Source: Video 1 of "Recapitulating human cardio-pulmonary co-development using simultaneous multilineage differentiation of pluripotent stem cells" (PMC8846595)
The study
The authors treat human induced pluripotent stem cells with small molecules to make cardiac and lung progenitors in one culture. On Day 15 the cells are moved to 3D suspension culture, where they form microtissues (μTs), in a maturation medium containing the WNT activator CHIR99021 (CHIR). From Day 18 CHIR is left out (KDCI medium) and culture goes on for another 7 days.

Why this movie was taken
It is part of the test of what removing CHIR does to the microtissues. It shows a living microtissue, called cardiac in the caption, 7 days after CHIR withdrawal (about Day 25). The view is a single panel of grey transmitted light, with no fluorescent marker described. Small red patches appear on bright spots; the paper does not explain them, and they may be a camera saturation warning rather than a reporter. The cell line (probably BU3-NGST), frame interval, playback speed and scale are not given for this movie. The blurred round object at the right is not identified.

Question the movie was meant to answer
What, if anything, does the microtissue do over time at this stage, in which parts, and with what timing?

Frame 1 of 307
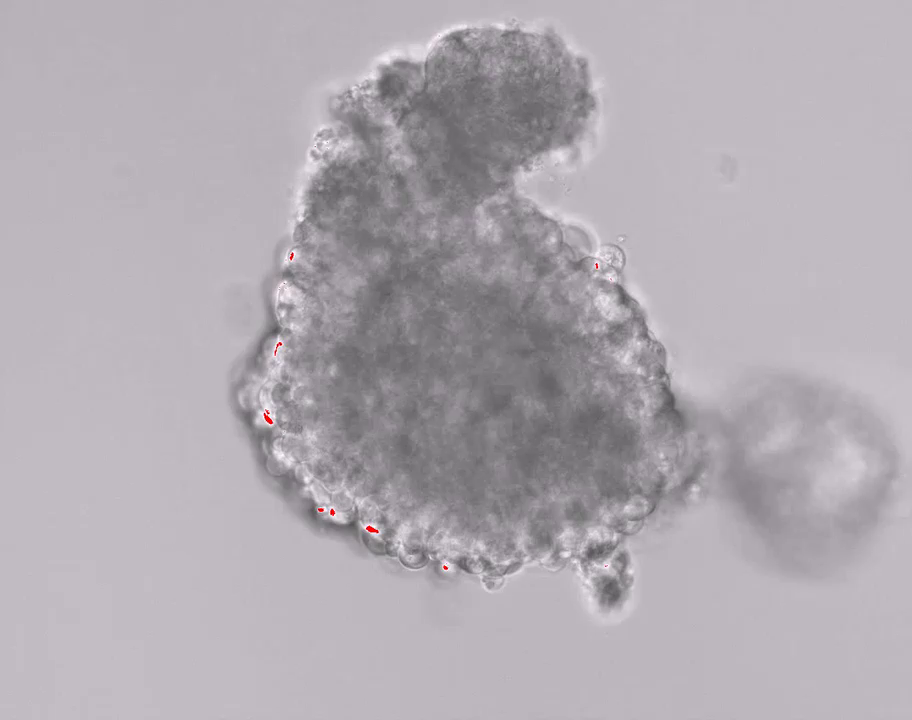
This microtissue is a compact aggregate of human iPSC-derived cells, called cardiac in the caption, although the co-differentiation makes both cardiac and lung progenitors and nothing here labels either. CHIR blocks GSK3 and so stabilises β-catenin. In other work, sustained WNT signalling keeps immature cardiomyocytes dividing and supports lung progenitors, so seven days without it could let the cardiac cells mature further. Working cardiomyocytes depolarise spontaneously or through gap junctions with their neighbours, release calcium and shorten their sarcomeres. If enough of them are coupled, the tissue should twitch rhythmically as a unit; isolated patches would move alone, and non-muscle cells would only be dragged along. The movie tests which of these occurs.

At the start, the cells hold together as a broad main body joined to a smaller, dense lobe through a narrower neck, which suggests fused aggregates or uneven growth. The interior is too thick and scattering to resolve cells. Around much of the main body, rounded cells or blebs bulge outward, probably loosely attached or dying surface cells, though fluid-filled vesicles are possible, and a small clump hangs from the lower edge. One still frame cannot show whether the tissue is contracting, or at what phase; this outline is the reference for later movement.

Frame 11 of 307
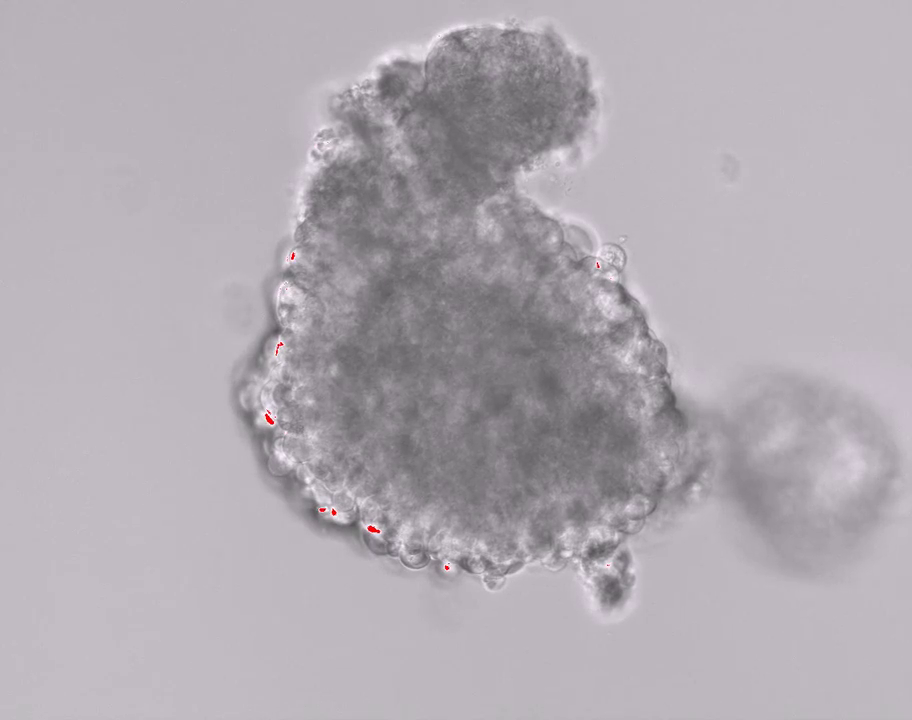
The microtissue is mechanically quiet over this interval, with no twitch visible in the main body, the neck or the smaller lobe. A contraction by coupled cardiomyocytes should pull opposite edges toward each other or bend the neck, then let them relax. Instead, the rounded surface cells on both flanks and the hanging clump shift very slightly in the same direction, and a speck in the surrounding medium appears to shift with them, so drift explains this better than sarcomere shortening. The surface blebs keep their shapes and attachments, with no sign of cells being shed.

This quiet stretch could be the rest between widely spaced beats, when cardiomyocytes are repolarised and cytosolic calcium is low. It would also fit a tissue with too few mature or coupled cardiomyocytes to move this mass. Because the frame interval is unknown, the pause cannot be converted to a beat rate, and it does not show that the tissue cannot contract.

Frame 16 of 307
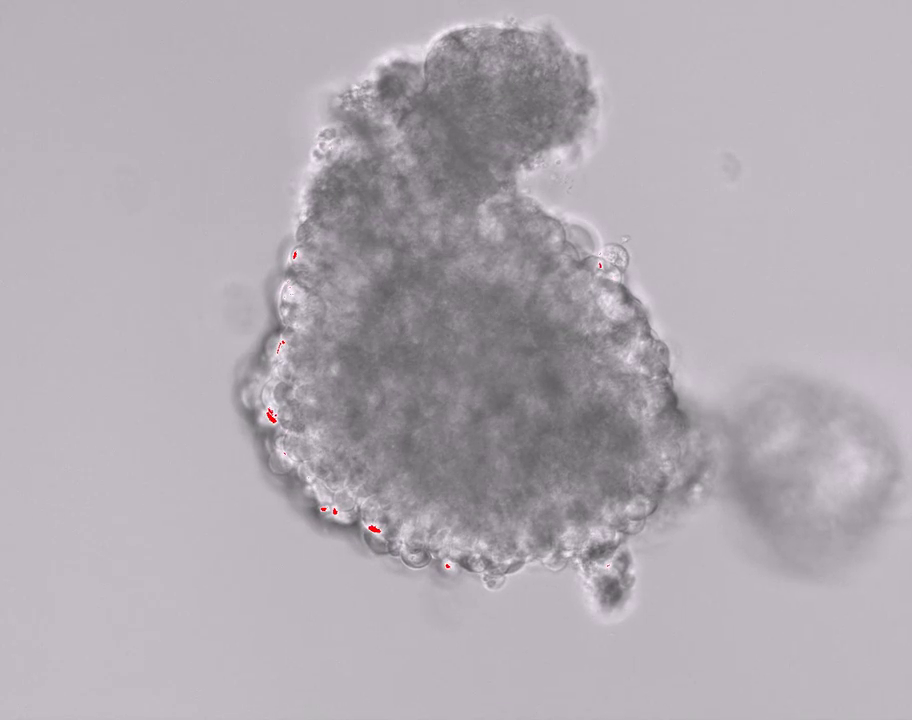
The microtissue contracts for the first time in view, and it does so by bending at its neck. Between about frames 11 and 13 the smaller lobe tilts by nearly two degrees toward the flank away from the blurred neighbour, while the main body turns slightly the opposite way. Across the outer side of the junction, tissue spanning lobe and body shortens by about 4%, and the notch on the other side opens. Drift, or rocking of a stiff tissue, could not turn two joined parts in opposite directions, so this is real deformation. By frame 16 it has begun to release.

Coupled cardiomyocytes near the outer side of the neck probably shortened as calcium rose, folding the lobe toward the body; the thin neck may also bend most simply because it is the weakest place. Surface cells on that outer flank move inward and toward the neck, keeping their shapes as passengers. The opposite shoulder moves the same way but slightly less, so the body narrows only a little. The lower margin follows weakly and the hanging clump hardly moves. One event does not yet make a rhythm.

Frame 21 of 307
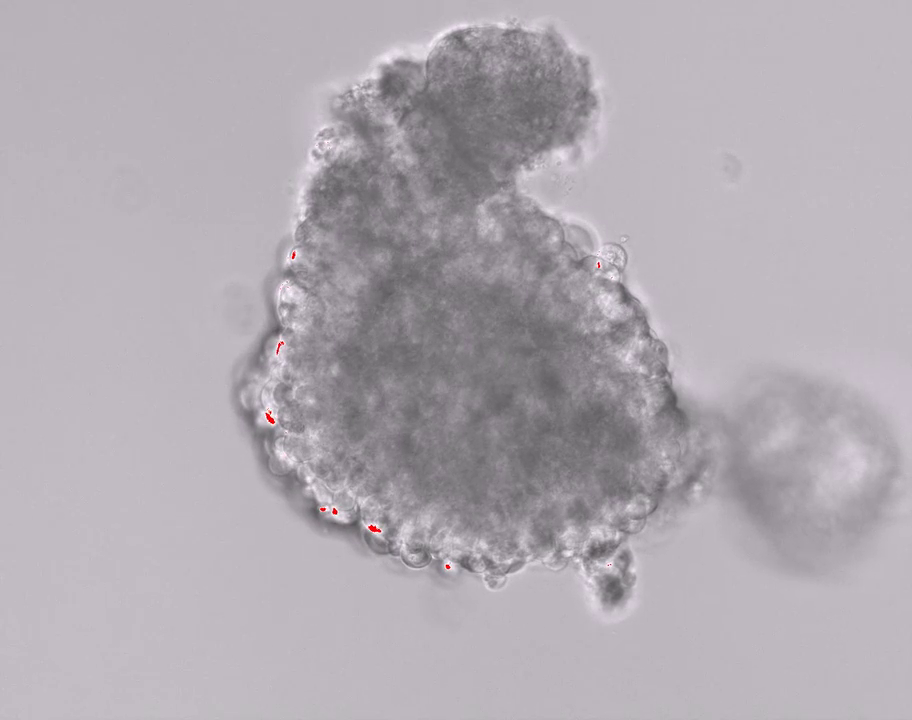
The microtissue relaxes from its first contraction, and the neck straightens. The lobe swings back, the notch on the far side closes again, and by frame 19 the outer side of the junction has regained most of its length. Surface cells on the outer flank ease back outward, and the opposite shoulder returns with them. The lower margin and hanging clump show only small shifts, so the recoil, like the pull, is concentrated in the upper body and lobe.

If cardiomyocytes drove the bend, this is their relaxation: calcium is pumped back into the sarcoplasmic reticulum or out of the cell, cross-bridges detach, and the stretched and compressed tissue recoils. The last part of the return is slower than the first, probably because passive tissue creeps back after most force has gone. An out-and-back bend that reverses within a few frames is what a beat would look like, but a single one establishes neither rhythm nor how far excitation spreads.

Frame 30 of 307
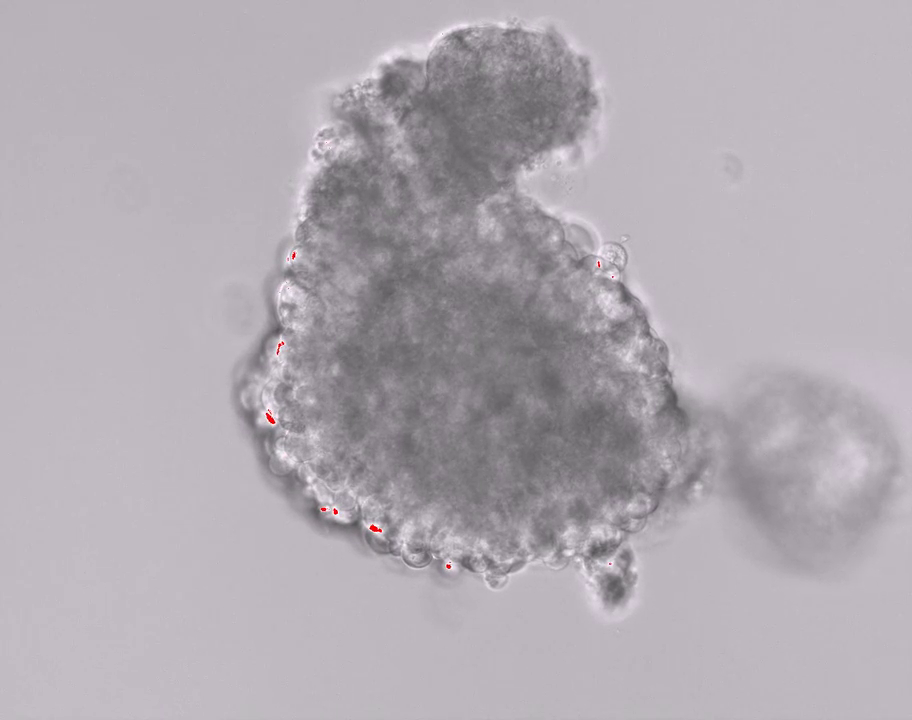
The microtissue is at rest, and the twitch does not repeat. Neither flank of the main body moves inward and recovers, and the neck does not bend again. The only change within the tissue is the last of the recovery: the outer side of the junction keeps lengthening by a sliver as the lobe creeps back to its resting angle. The surface cells along the lower margin and the hanging clump end slightly toward the side of the blurred neighbour, and a speck in the medium shifts the same way, so slow drift explains that displacement better than cells shortening.

If the earlier bend was a beat, the cardiomyocytes that drove it are now probably in diastole, with calcium low and most cross-bridges detached while a pacemaker cell drifts back toward threshold. The slow final creep may be passive recoil of the surrounding tissue, or calcium still falling; transmitted light cannot tell these apart. This rest already outlasts the twitch. The surface cells remain attached and keep their shapes. A second bend at the same neck is needed to show a rhythm.

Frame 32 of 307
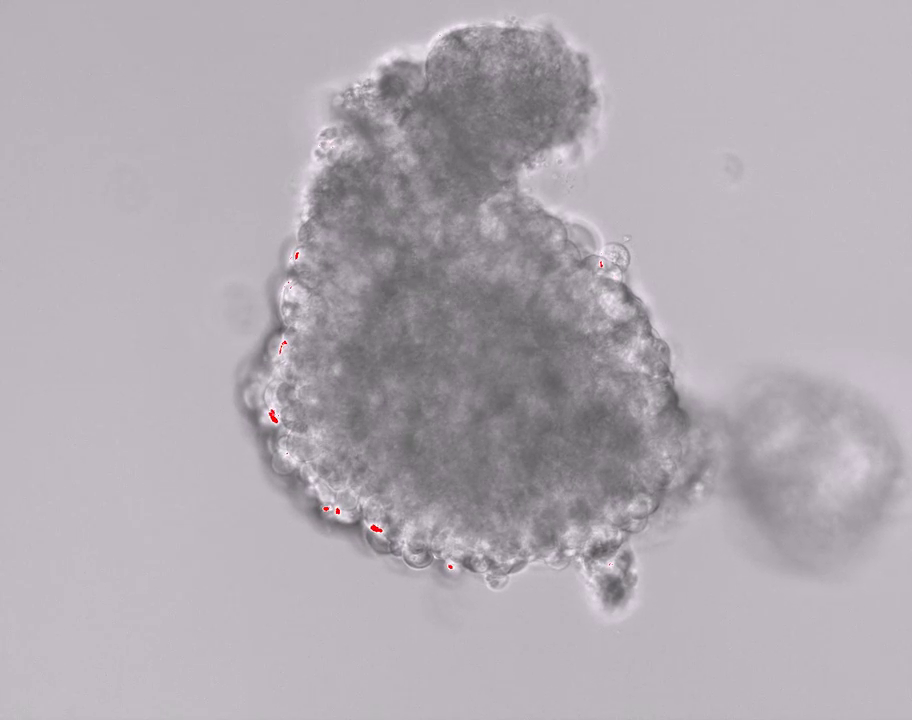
The microtissue twitches again, bending at the same neck. Within two frames of rest the surface cells on the outer flank move inward, and at the same moment the lobe tilts the other way, toward that flank, so that the outer side of the junction shortens and the notch opens. The shift fades along the lower margin and is almost absent in the hanging clump. The medium speck does not jump, so the whole field has not moved. A rapid start after a long pause, with the same pattern of bending, makes a spontaneous beat by cardiomyocytes the best reading.

Probably a pacemaker cell reached threshold and excited its coupled neighbours, whose rising calcium shortened sarcomeres and pulled the lobe and body toward each other on one side. The opposite shoulder shifts the same way as the outer flank, as the upper body swings rather than squeezing all round. The blurred neighbour moves about as far as the flank beside it; it probably touches or is tethered to the tissue and is towed. Relaxation has not yet been seen, and two events do not establish a regular rhythm.

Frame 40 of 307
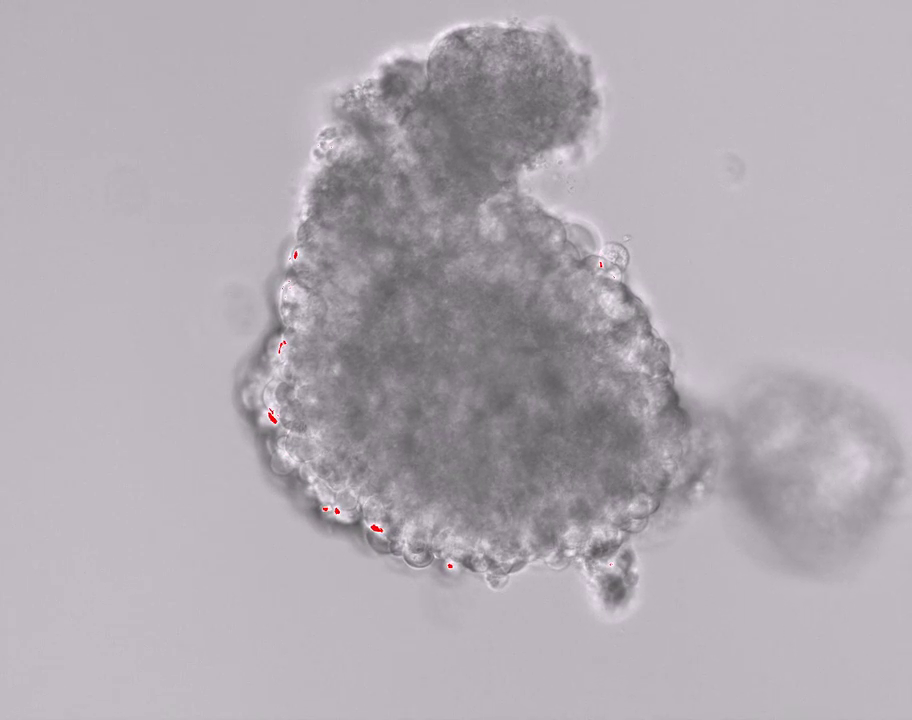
The microtissue completes its second twitch and relaxes, supplying the recovery phase missing from the last note. The neck bends a little further until about frames 34 to 36, then straightens: the lobe swings back, the notch closes and the outer side of the junction has recovered about four fifths of its shortening by frame 40. Surface cells on the outer flank ease outward over the same frames. The lower margin barely moves, and the hanging clump shows little return.

A quick start followed by a slower return suits cardiomyocytes: calcium release shortens sarcomeres abruptly, whereas relaxation waits for SERCA and the sodium-calcium exchanger to clear calcium and for deformed neighbours to recoil. With two similar out-and-back bends at the same neck, a spontaneous beat is now well supported, and simple rocking does not explain lobe and body turning in opposite directions. The lobe itself hardly changes size, so it may be mostly carried on the bending neck; whether it holds contracting muscle cannot be told. One gap between twitches cannot establish regularity.

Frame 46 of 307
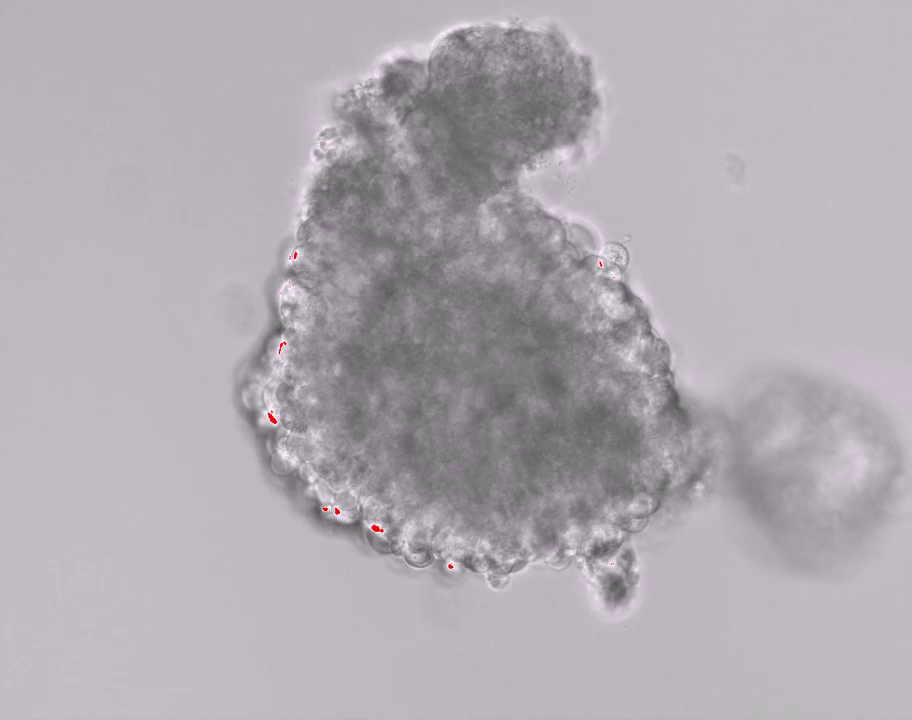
The microtissue rests after its second twitch. Surface cells on the outer flank show no inward pull and return, and the lower margin and hanging clump show no contraction. Recovery is not quite finished at first: the outer side of the junction goes on lengthening slowly to about frame 46, as the lobe creeps back to its resting angle. Relaxation therefore seems to have a fast phase and a slow tail, as after the first twitch.

If cardiomyocytes drive the twitches, they are probably in diastole, with calcium low, cross-bridges mostly detached and a pacemaker cell drifting back toward threshold; none of this is visible directly. The tail could be passive creep of deformed tissue or the last of the calcium being cleared. The stillness is not yet a missed beat. The first twitch began at about frames 11 to 13 and the second near frame 31 to 32, so a steady rhythm would bring the next start at about frames 51 to 53. A third bend at the same neck around then would support regular pacemaking, whereas a much longer silence would suggest irregular firing.

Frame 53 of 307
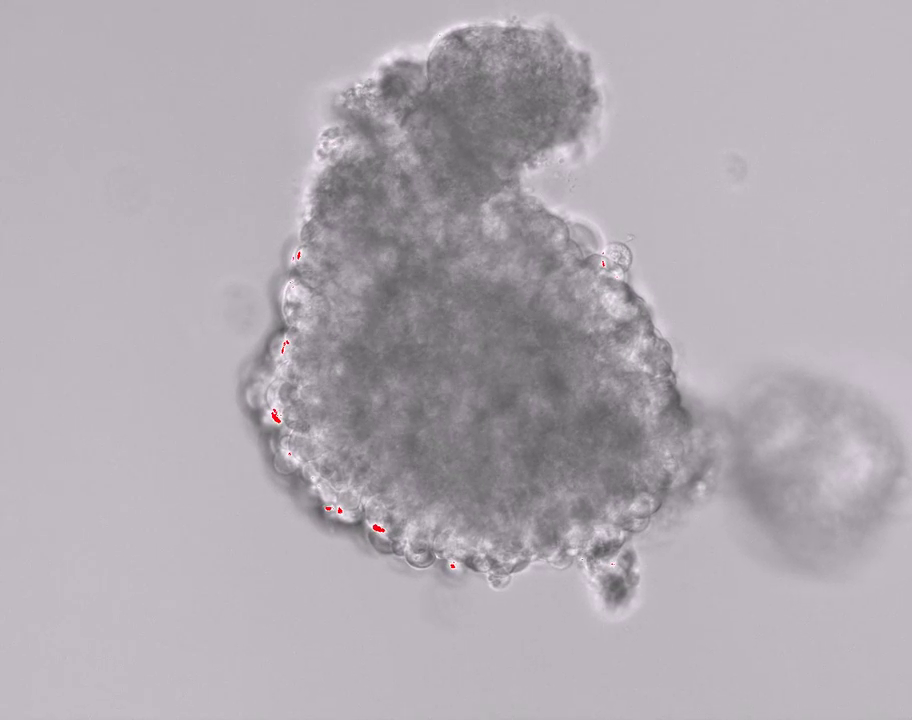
The microtissue begins a third twitch at the same neck, so repeated beating by cardiomyocytes is now convincing. The tissue stays at rest through frame 50, shows a hint of movement at 51 to 52 and bends clearly by 53. Surface cells on the outer flank move inward, while the lobe tilts toward that flank and the notch opens. The shift weakens along the lower margin, and the hanging clump barely moves.

This start comes when steady pacing predicted. The two gaps so far are both close to 20 frames, which fits a regular rhythm, though two intervals cannot prove it. Pacemaker cells probably recover, drift to threshold and recruit coupled neighbours on a similar cycle each time.

The opposite shoulder again moves the same way by a similar amount. Muscle pulling on one side of the neck, swinging the upper body one way and the lobe the other, would produce this; symmetrical squeezing would not. Relaxation has not yet been seen for this beat.

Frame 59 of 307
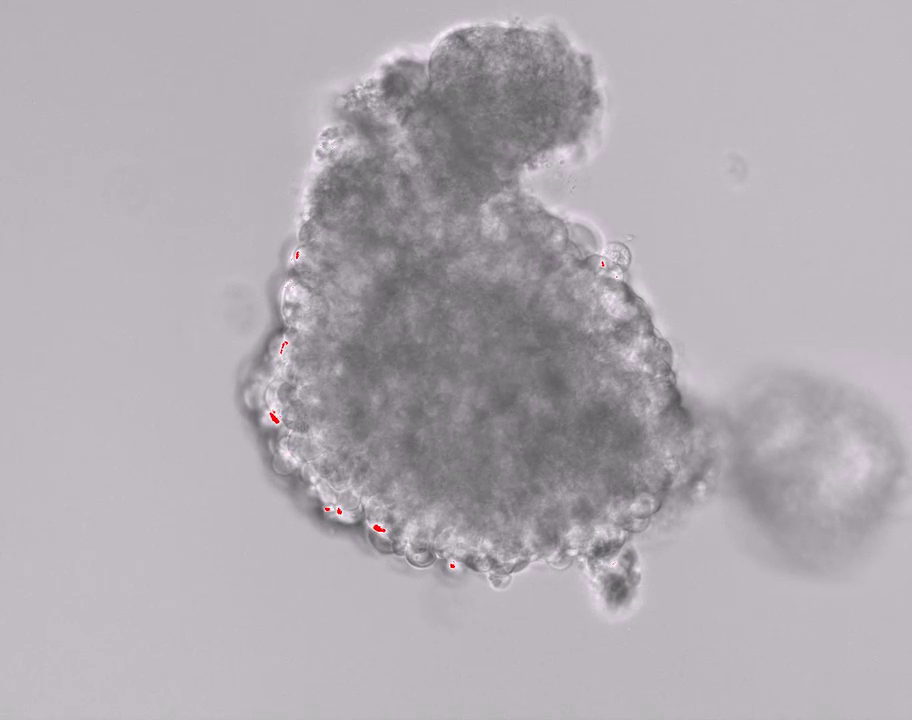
The microtissue passes the peak of its third twitch and relaxes, so this beat now has the recovery phase missing from the last note. The neck bends a little further to about frames 54 to 55, then straightens. Surface cells on the outer flank ease outward by frames 57 to 59, the lobe swings back the opposite way and the notch closes. The opposite shoulder returns with the flank, though less, while the lower margin and hanging clump stay nearly fixed.

The second twitch also peaked about three to four frames after it began and recovered over the next several. This repeated time course, with a quick pull and slower release at the same neck, suits a calcium transient in one coupled group of cardiomyocytes, probably now clearing calcium as neighbouring tissue recoils. By frame 59 roughly three quarters of the shortening across the outer junction is undone, so recovery is still incomplete. If pacing is steady, the next start should fall near frame 72 to 73.

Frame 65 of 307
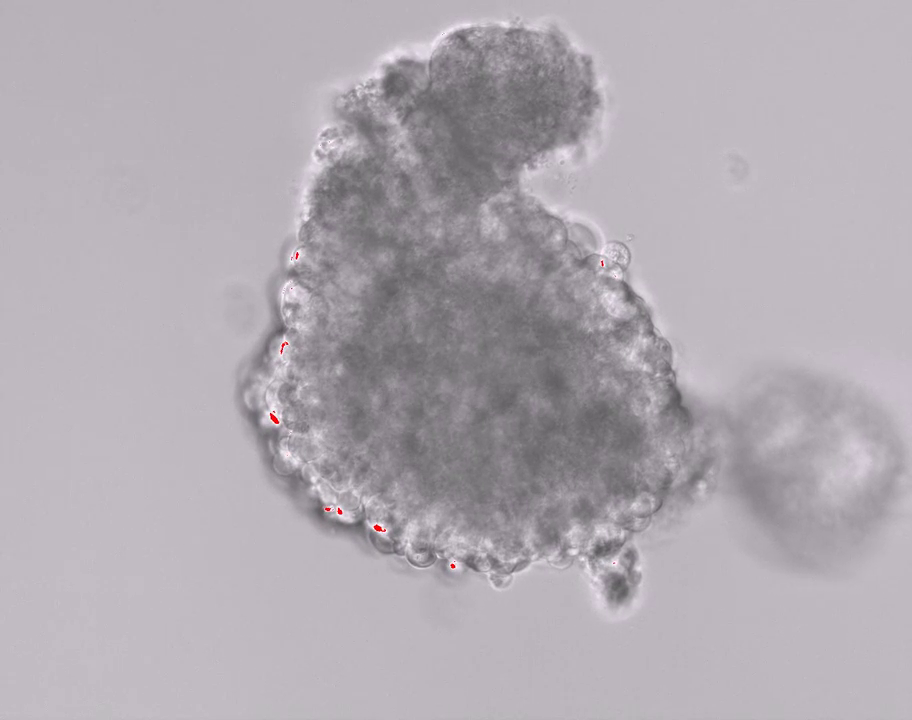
The microtissue is back at rest after its third twitch. Surface cells on the outer flank hold their positions, and the opposite shoulder, smaller lobe and hanging clump show no new pull and return. Most of the recovery was over by frame 60, but the outer side of the junction still lengthens by a sliver to frame 65 as the lobe settles. This slow tail fades steadily, so it does not suggest sustained contraction.

If cardiomyocytes drive these twitches, calcium has probably fallen enough for most cross-bridges to detach, while a pacemaker cell depolarises slowly toward its next threshold. Each cycle thus has a short contraction followed by a much longer pause, during which the tissue finishes settling, as after the second twitch. This stillness is no missed beat, because steady pacing would not bring the next start until about frames 72 to 73. It neither strengthens nor weakens the case for a regular rhythm.

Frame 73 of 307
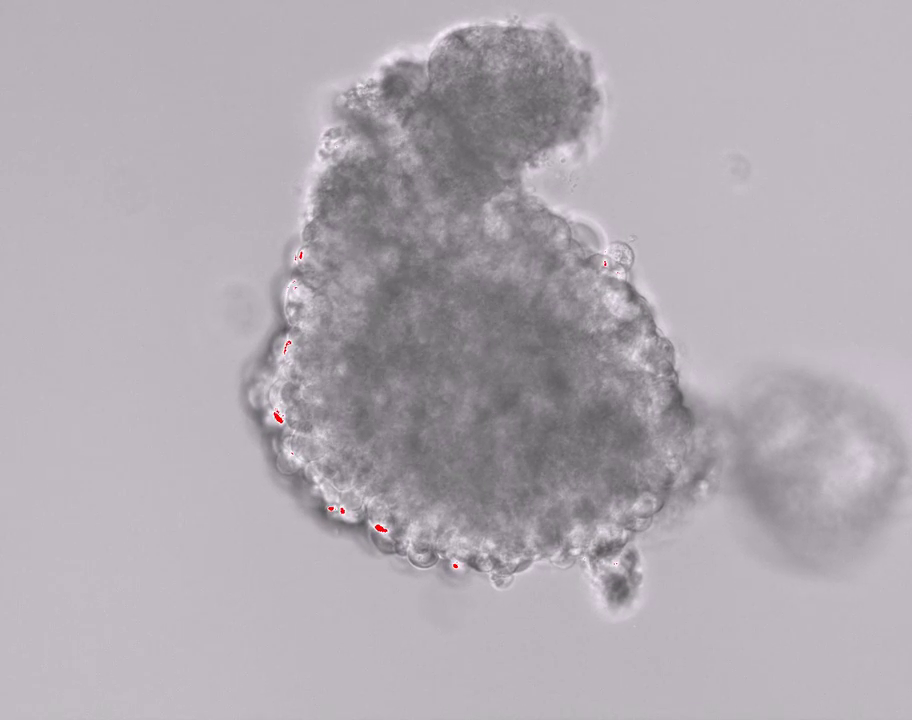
The microtissue starts a fourth twitch at the same neck, almost exactly when steady pacing predicted, which strengthens the case for spontaneous beating by cardiomyocytes. The tissue stays at rest through frame 70, moves faintly by 71 to 72 and bends clearly at frame 73. Surface cells on the outer flank shift inward, the lobe tilts to meet them and the notch opens. The displacement is weaker along the lower margin and smallest in the hanging clump, repeating the earlier gradient.

The three start-to-start gaps are now all about 20 frames, so the rhythm looks regular rather than sporadic. Occasional knocks would not keep that interval, nor bend the same hinge each time. A stable pacemaker group probably reaches threshold after each diastole and excites the same coupled muscle. The opposite shoulder again moves the same way as the flank, consistent with a one-sided pull. The movie catches only the onset here; peak and relaxation are still to come.

